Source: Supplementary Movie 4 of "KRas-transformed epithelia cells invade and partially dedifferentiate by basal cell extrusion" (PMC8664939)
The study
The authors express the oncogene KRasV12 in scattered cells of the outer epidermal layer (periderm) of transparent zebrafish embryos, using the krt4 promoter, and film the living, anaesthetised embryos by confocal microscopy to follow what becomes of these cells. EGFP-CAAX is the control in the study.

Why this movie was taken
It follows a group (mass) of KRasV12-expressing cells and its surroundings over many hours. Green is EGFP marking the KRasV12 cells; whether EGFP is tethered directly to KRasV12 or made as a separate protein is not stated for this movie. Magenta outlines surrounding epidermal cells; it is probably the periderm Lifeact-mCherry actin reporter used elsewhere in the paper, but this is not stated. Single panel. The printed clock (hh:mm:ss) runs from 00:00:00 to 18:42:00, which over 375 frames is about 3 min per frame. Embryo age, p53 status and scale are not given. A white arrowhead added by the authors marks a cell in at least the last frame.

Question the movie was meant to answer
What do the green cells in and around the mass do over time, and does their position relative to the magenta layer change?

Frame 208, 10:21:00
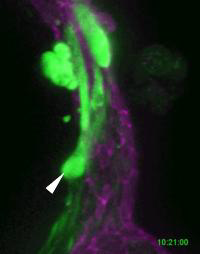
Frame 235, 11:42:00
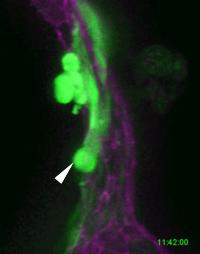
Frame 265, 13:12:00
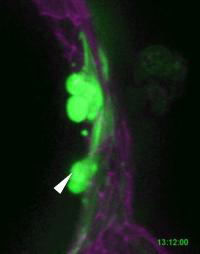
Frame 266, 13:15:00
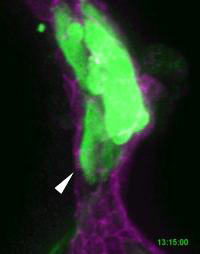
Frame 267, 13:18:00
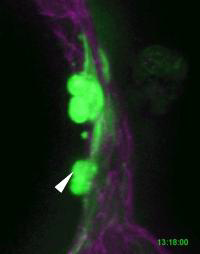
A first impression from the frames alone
Apparent reversal of extrusion: a protruding cluster comes to lie within the epidermal outline while still bright. Seen: from 10:21 to about 13:12 the cluster bulges from the free edge with little or no marker on its outer side. By 14:57 faint marker borders it, and by 16:27 marker-outlined epidermis lies on both flanks, with a gap remaining. The cells keep bright EGFP. Established: oncogenic cells in epithelia can leave apically, persist, or leave basally. Inference: cells that look committed to apical loss may be recaptured, overgrown by spreading epidermis, or slipping beneath it. Rotation of the tissue edge could produce the same projection.

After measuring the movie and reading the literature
Bulging Ras cell cluster drops inside skin outline
In one zebrafish embryo, a single clump of cancer-gene cells that bulged from the edge of the skin for hours shifted inwards in about half an hour and came to lie inside the visible skin outline, but the flattened movie cannot show whether the clump had ever left the skin.

Whether this clump was ever outside the skin could not be tested: the published movie carries no depth information, and no main figure shows sections of it. What follows concerns one cluster in one embryo.

A mass of KRasV12 cells sits at the edge of a narrow band of embryonic skin. Early on, visible periderm marker borders its left flank. From about frame 85 cells there round up and crowd, and from about frame 180 a rounded cluster bulges over dark background. It stays for hours, joined to a green strand running along the tissue.

The reported change is real. Of the rows between 40 and 140, 54 lacked an adjacent marker border in the block from frame 290, 38 from 294 and none from 298, and the border persists to the end. Spliced frames were removed, a static ghost outside the tissue hardly moves, and epidermal brightness at the bottom is steady.

The left epidermal edge below the cluster stays within 82-86 px and the edge above within 54-59 px, while the cluster's own left edge travels from about 57 to 94 px. During the switch, 3 of 3 green pieces shift 7-8 px right and 3 of 3 magenta blocks shift 1-3 px. This favours green cells withdrawing behind a fairly constant outline over neighbouring skin advancing across them. Rolling of the tissue contributes, since all 12 tissue points tracked in magenta also drift right. A rigid roll large enough to carry the strand predicts about two to three times the magenta motion measured, but that model is crude and rolling with growth or bending remains possible.

'Reversal of extrusion' goes beyond the evidence. No constricting ring or separation of the cluster was seen. Faint red extends beyond the supposedly bare flank and could be thin periderm, but the control failed: similar red surrounds a floating green sphere, and the faint signal was weaker earlier in the bulge. So neither exposure nor covering is shown, and the cause of the movement is untested.

The authors call the mass internalised and cite the movie only as the single case, in over 600, of a cell invading from a mass; a reviewer found its green bodies hard to read. The nearest paper opened shows rounded peridermal cells retained in myosinVb-deficient zebrafish, with orthogonal views; there cells flatten back, here they stay round. Three other movies showed no repeat but are not fair tests. A genuine, ambiguous single event of modest interest.

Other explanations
A. Whole-tissue roll or bend alone (about 28%). For: all green pieces move the same way at once; 12 of 12 magenta points tracked in the tissue move right from f249 to f329 (3.6-12.8 px); the upper right edge moves right by about 15-20 px; one green cell on the right edge fades from view. Against: carrying the stalk across by rigid roll needs about 47 degrees and predicts magenta shifts of 12.6-21.2 px, whereas 6.2-7.9 px was measured at 4 of 4 points. The model assumes a cylinder and front-face landmarks, so rolling with growth is not excluded.
B. Active spreading of neighbouring periderm over a cluster previously outside (about 12%). For: a thin magenta line extends down the cluster's upper left side at f294-304, and the stalk border rises gradually from f280. Against: the measurable edge does not advance while green retreats from it, and most of the bare rows change within two 4-frame blocks.
C. Reversal of committed apical extrusion (about 5%). For: the cluster bulged for over 5 h and kept bright EGFP. Against: no constricting ring or separation of the cluster was seen. In Movie S2 (one cell followed) the extruding cell rounds and is gone within 11 frames.
D. Splice, gain, focus or display artefact (about 5%). Against: spliced frames excluded; ghost and bottom-tissue brightness steady; change persists to the end.

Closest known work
PMC8496789 (Grhl3/MyosinVb, zebrafish epidermis; opened, passages) is the nearest. Same: rounded peridermal cells in living zebrafish are retained rather than extruded, shown by time-lapse with orthogonal projections. Differs: myoVb-deficient single cells, not KRas; they flatten back to polygons within the sheet, whereas here a clump stays round and only its projected position changes. Left as new: one clump of KRasV12 cells that bulges for hours and then returns inside the projected outline.
PMC8664939 (source; opened). Same movie; calls the mass internalised; the outward bulge and return were not found there.
PMC6224566 (vSrc extrusion, zebrafish; abstract only). Transformed cells extrude; no return mentioned in the abstract.
PMC4337653 (defective apical extrusion gives masses and basal extrusion; abstract only). Related background.
PMC11821535 (mouse epidermal tolerance of oncogenic mutations; abstract only). A different process.

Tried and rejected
Tested and not sufficient as full explanations: spliced frames, stage drift (ghost shift 0-2.4 px), gain or focus step, rigid roll alone under a simple cylinder model, outward advance of the measurable left edge. Abandoned: red intensity over the cluster as a sign of periderm in front, because bleed-through dominates and, if this is a maximum projection (not stated for this movie), depth is lost. Failed control: the floating green sphere; its left side touched the mass and its right side carries red of its own, so faint red beside the cluster cannot be assigned to periderm. The adjacent-red measure for rows 45-70 at frames 254-272 is contaminated by neighbouring epidermis.

